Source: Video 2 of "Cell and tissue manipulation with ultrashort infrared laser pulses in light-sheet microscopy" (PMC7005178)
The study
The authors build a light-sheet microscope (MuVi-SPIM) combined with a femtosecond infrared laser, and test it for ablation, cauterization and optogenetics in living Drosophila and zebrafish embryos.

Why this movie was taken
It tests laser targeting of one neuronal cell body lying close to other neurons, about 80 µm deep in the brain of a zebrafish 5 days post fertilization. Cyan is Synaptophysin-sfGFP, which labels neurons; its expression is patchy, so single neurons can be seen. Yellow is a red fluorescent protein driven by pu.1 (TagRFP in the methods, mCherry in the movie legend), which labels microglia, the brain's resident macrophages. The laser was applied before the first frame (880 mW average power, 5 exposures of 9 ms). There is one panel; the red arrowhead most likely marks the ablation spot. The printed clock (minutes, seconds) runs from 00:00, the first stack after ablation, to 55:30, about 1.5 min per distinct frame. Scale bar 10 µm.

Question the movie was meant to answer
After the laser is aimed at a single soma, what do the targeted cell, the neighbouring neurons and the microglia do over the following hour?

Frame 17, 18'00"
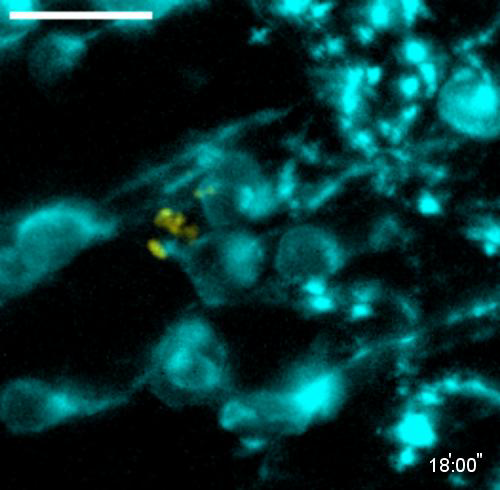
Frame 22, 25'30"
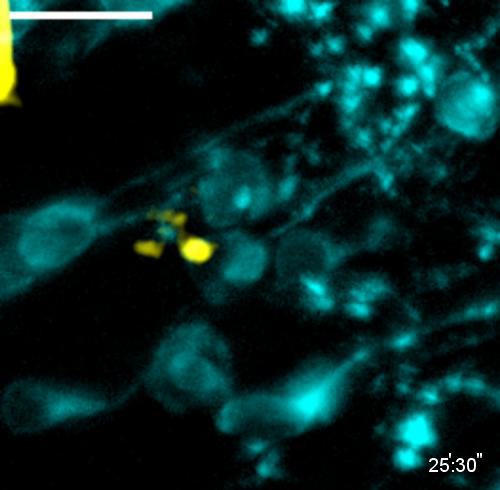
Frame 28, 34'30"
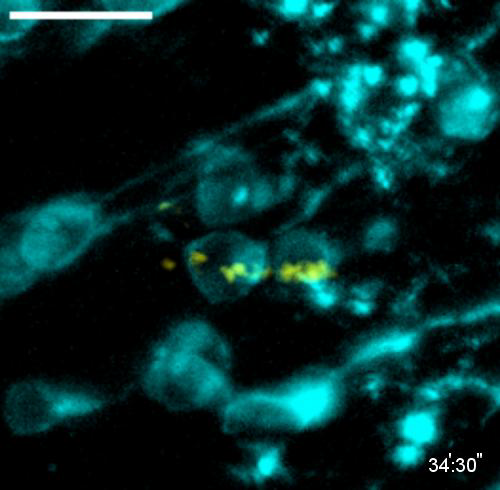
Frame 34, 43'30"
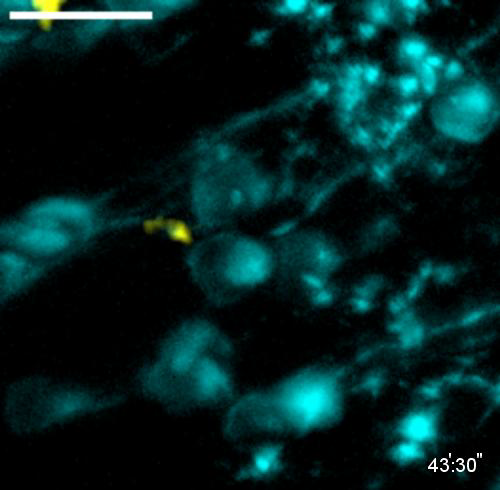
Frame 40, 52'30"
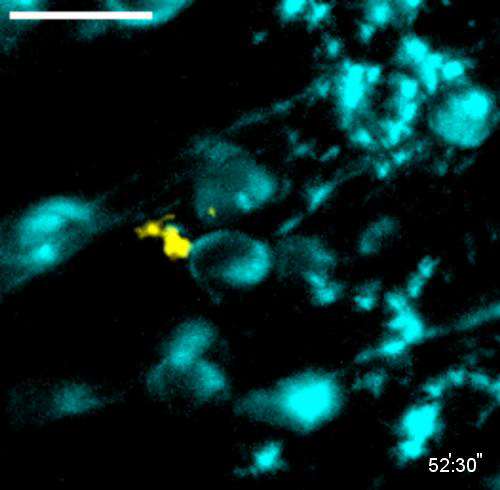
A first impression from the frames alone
A labelled fragment survives about 40 min of repeated microglial covering without visible uptake. The piece is seen from 16:30–18:00. pu.1-labelled lobes cover it (21:00, 24:00, 30:00, 49:30) and then expose it again (25:30–28:30, 31:30, 39:00, 46:30, 54:00–55:30). A free corpse fragment would be expected to be internalized and carried off. A piece that stays put through repeated covering suggests aborted phagocytic cups, debris still tethered to living membrane, or a living neurite tip being probed and spared. Zebrafish microglia are known to abort about 40% of cups (PMC9674339), but such persistent revisiting of one object is not explained by the background, and the authors' legend reports engulfment of the ablated neuron.

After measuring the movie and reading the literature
Neuron fragment outlasts repeated covering by microglia
After one fish brain neuron was killed by laser, a labelled speck about a micrometre wide stayed near the injury for 36 minutes while microglial signal covered and uncovered it about six times, but points beside it were covered almost as often, so the microglia may not have been acting on the speck itself.

The movie's legend says a microglia engulfs the laser-killed neuron. The first reader saw that a small labelled piece is left, is covered repeatedly, and survives.

First, what speaks against the strong reading. Points 0.7–2 µm beside the piece are covered by the microglia in 4–5 separate episodes (medians), against 6 for the piece, and up to 29% of nearby points match it. The microglia is busy over the whole site; nothing shows that it returns to this piece in particular. The count itself runs from 4 to 7 with the threshold. Enclosure, pH and attachment cannot be tested without stacks and markers. It is one piece in one animal, and Video 3 offered no comparable case.

What is seen is solid in its narrower form. From 19:30 to 55:30 a GFP spot, about 1.0–1.8 by 0.7–1.05 µm when measured with little cover, stands well above the dark tissue in 25 of 25 frames. It is covered in 9 of those frames and largely clear in 16. GFP persists under the cover in all 8 frames where bleed-through could be checked. It ends 0.9 µm from its place at 27:00 and 1.4 µm from its place at 19:30. Earlier identity is unsafe, so the reader's start at 16:30 is too early, and one frame (25) needed hand seeding.

The best clue to why it stays is a faint strand. Using every uncovered frame, the strongest continuous path leads up-left toward the fibre bundle in 12 of 16 frames; in 13 of 16 it holds at least a fifth of the piece's brightness. It does not vanish when the path starts beyond the piece's own length, and it is lost when the start is moved 1.3 µm sideways. But four frames show a clear gap, three point to the neighbour instead, and some other shifted starts also find fibres. So the piece is probably attached to or part of surviving neurites; that the strand holds it against the microglia is untested, and dead debris and a living varicosity look alike.

"Not carried off" is therefore safer than "not taken up". Red is clipped, low red remains around the exposed piece, and a thin phagosome wall could be invisible. 

The paper does not describe the piece. Fig. 3b, the only figure of this experiment, stops at 20 min; the remaining supplement holds nothing on it. Aborted cups in zebrafish microglia (PMC9674339), debris uptake after single-neuron ablation (PMC4553390) and long microglial contacts with living axons (PMC7963485) are known. What remains is one example of incomplete clearance: the legend's "engulfing" is not contradicted for the bulk of the soma, but one labelled piece is still there at the end.

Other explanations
(a) Aborted phagocytic cups on free debris, about 15%: for, well described in zebrafish microglia and single-frame covers match that time scale; against, nearby points are covered nearly as often, and the strand. (b) Piece already in a phagosome of a microglia that stays, its thin cytoplasm below display, about 15%: for, red is clipped hard, one frame (28) shows separate islands, lobes appear by eye to ring the piece in 21, 29 and 39, and red around the exposed piece (ring mean 1.4–7.5 in frames 23, 26, 28, 32, 35, 36, 41) is low but above background (0–0.3), though blur or compression could give this; against, the strand and no carrying off. (c) Microglia only passing above or below, about 15%: for, the offset control shows no strong specificity and one rendered view cannot show enclosure; against, ringed shapes by eye only. (d) Different objects entering the plane (part of c): against, contrast in 25 of 25 frames and one elongation axis (44–67 degrees in 10 frames). (e) Bleed-through, drift, repeated frames: rejected; only frames 1–5 repeat.

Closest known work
PMC9674339 (opened passages), nearest: zebrafish microglia, light-sheet, about 10 contacts per hour, about 40% of cups aborted, aborted meaning a cup of >=1.5 min that fails to close or releases; it describes attempts, and the passages read do not follow one object through several. It cites Mazaheri 2014 (not opened). PMC4553390 (opened): single spinal neuron ablation, debris taken up in 20–30 min; here a piece remains at 55 min. PMC7963485 (opened): Xenopus microglia contact living axons for minutes to hours and take partial bites; fits a living-neurite reading, but no ablation of the contacted cell. PMC9744438 (opened): commentary. PMC7262594 (opened): fly macrophages, nothing matching in the passages. PMC5964317 and PMC3780720 (found, not opened). Left as new: only one followed example of a stationary, apparently attached remnant left under a microglia for 36 min.

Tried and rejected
Targeted revisiting: weakened by the offset control. Microglial pulling: covered steps do not exceed exposed ones except frames 24–26. Brightness decay as digestion: unusable, display scaling varies. Size match to neuropil boutons: segmentation merged most puncta. My first path test used 11 hand-picked frames; it was replaced by all 16 uncovered frames. Bleed-through, drift and repeats rejected. Video 3 gave no comparable piece.

